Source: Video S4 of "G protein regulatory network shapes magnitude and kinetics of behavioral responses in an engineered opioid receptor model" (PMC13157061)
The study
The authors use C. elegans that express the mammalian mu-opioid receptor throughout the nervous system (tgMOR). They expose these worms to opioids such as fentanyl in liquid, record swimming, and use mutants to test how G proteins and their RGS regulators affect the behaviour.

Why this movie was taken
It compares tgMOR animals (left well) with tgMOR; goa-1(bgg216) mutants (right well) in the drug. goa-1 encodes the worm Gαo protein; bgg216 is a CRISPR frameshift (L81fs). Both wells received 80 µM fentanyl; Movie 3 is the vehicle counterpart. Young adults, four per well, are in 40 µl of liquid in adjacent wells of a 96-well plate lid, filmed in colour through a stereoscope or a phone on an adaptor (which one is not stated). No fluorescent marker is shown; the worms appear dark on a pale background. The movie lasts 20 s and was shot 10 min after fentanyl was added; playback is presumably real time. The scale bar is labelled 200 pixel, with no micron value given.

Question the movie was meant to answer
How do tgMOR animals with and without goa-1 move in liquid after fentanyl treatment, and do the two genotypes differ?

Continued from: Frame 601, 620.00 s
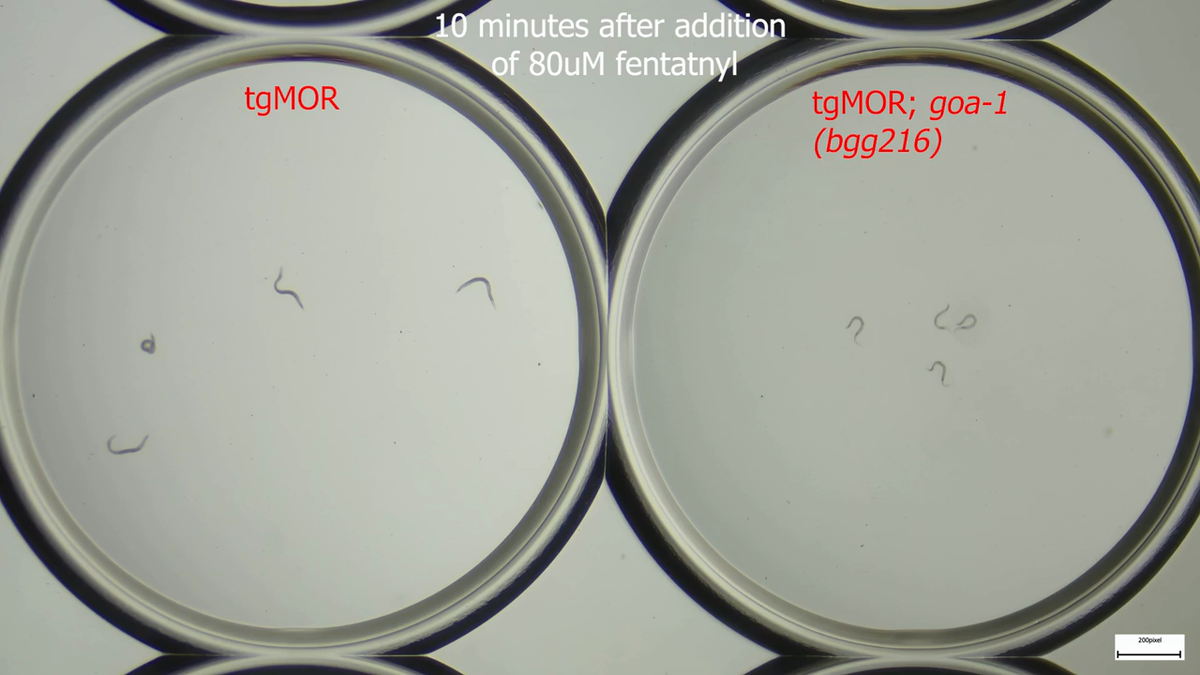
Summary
Swimming requires motor neurons to excite body-wall muscle on one side while relaxing the other, then swap. Fentanyl acting on neuronal MOR should engage Gi/o proteins; from other work, GOA-1 restrains acetylcholine release, so its recruitment would probably weaken this alternation.

From 600 to 620 s, the four tgMOR worms mostly held their bends and moved only slowly. One swung an end from one side to the other by about 603.5 s and back into a U by 604.5 s, an alternation of about 3 s that stalled at mid-body. Another hooked one end by 607 s and reopened it. The ringed worm loosened partly near 608 and 612.5 s but stayed coiled. None swam.

All four goa-1 mutants bent from side to side, with regular cycles of about 0.75-1.1 s. The isolated mutant travelled nearly two body lengths by 612.5 s, then reversed its wave direction, probably switching to backward movement with deeper bends. Prolonged coils (first at about 609.2-609.8 s, later in a second animal) and one nearly straight pause of about 2 s before 616.5 s interrupted the rhythm. Swimming returned after those that could be followed.

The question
Yes, the genotypes differ after fentanyl: tgMOR animals show sparse, slow end bends, whereas goa-1 mutants keep thrashing, with irregular stalls. The movie answers this clearly for these eight animals. The contrast appears within 600.00-602.00 s, when mutants reverse and tgMOR shapes largely persist, and holds through 606.40 and 613.00 s; 620.00 s shows the ringed worm still coiled.

In the paper's vehicle movie both genotypes swim. Freely swimming tgMOR animals there cycle about every 0.7-0.8 s and regular mutants about every 0.9-1.5 s. Fentanyl therefore goes with near loss of rhythm in tgMOR worms and no visible slowing in mutants. The mechanism is only partly answered: this fits a need for GOA-1 in opioid suppression, but higher excitation in mutants could offset inhibition arriving by another route. More animals and a rescue experiment are needed.

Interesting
1. A fentanyl-treated tgMOR worm can still switch sides at one end, but about four times more slowly than tgMOR animals swim in vehicle, and the bend does not reach the far end. The drug may spare weak local drive while suppressing fast rhythm and its spread along the body (moderate confidence). Calcium imaging of dorsal and ventral muscle, with optogenetic motor-neuron stimulation, could test this.

2. At least two goa-1 mutants intermittently coil, then release. A mutant also coils for about a second in vehicle, and goa-1 mutants coil on agar in other work (PMC8947233), so this is probably genotype rather than drug (moderate confidence). A tgMOR worm in vehicle coils too, so coiling is not unique to the mutant. Cholinergic- or GABAergic-specific goa-1 rescue would locate the cause.

3. The isolated mutant repeatedly flips its wave direction after 612.5 s, as mutants do in vehicle, and goa-1 mutants reverse often on agar (PMC8947233). The circuits choosing forward or backward movement thus still operate in fentanyl (direction change: high confidence; which is forward: moderate). Tracking with the head identified, across doses and in goa-1 worms lacking tgMOR, would show whether the drug alters reversal rate.

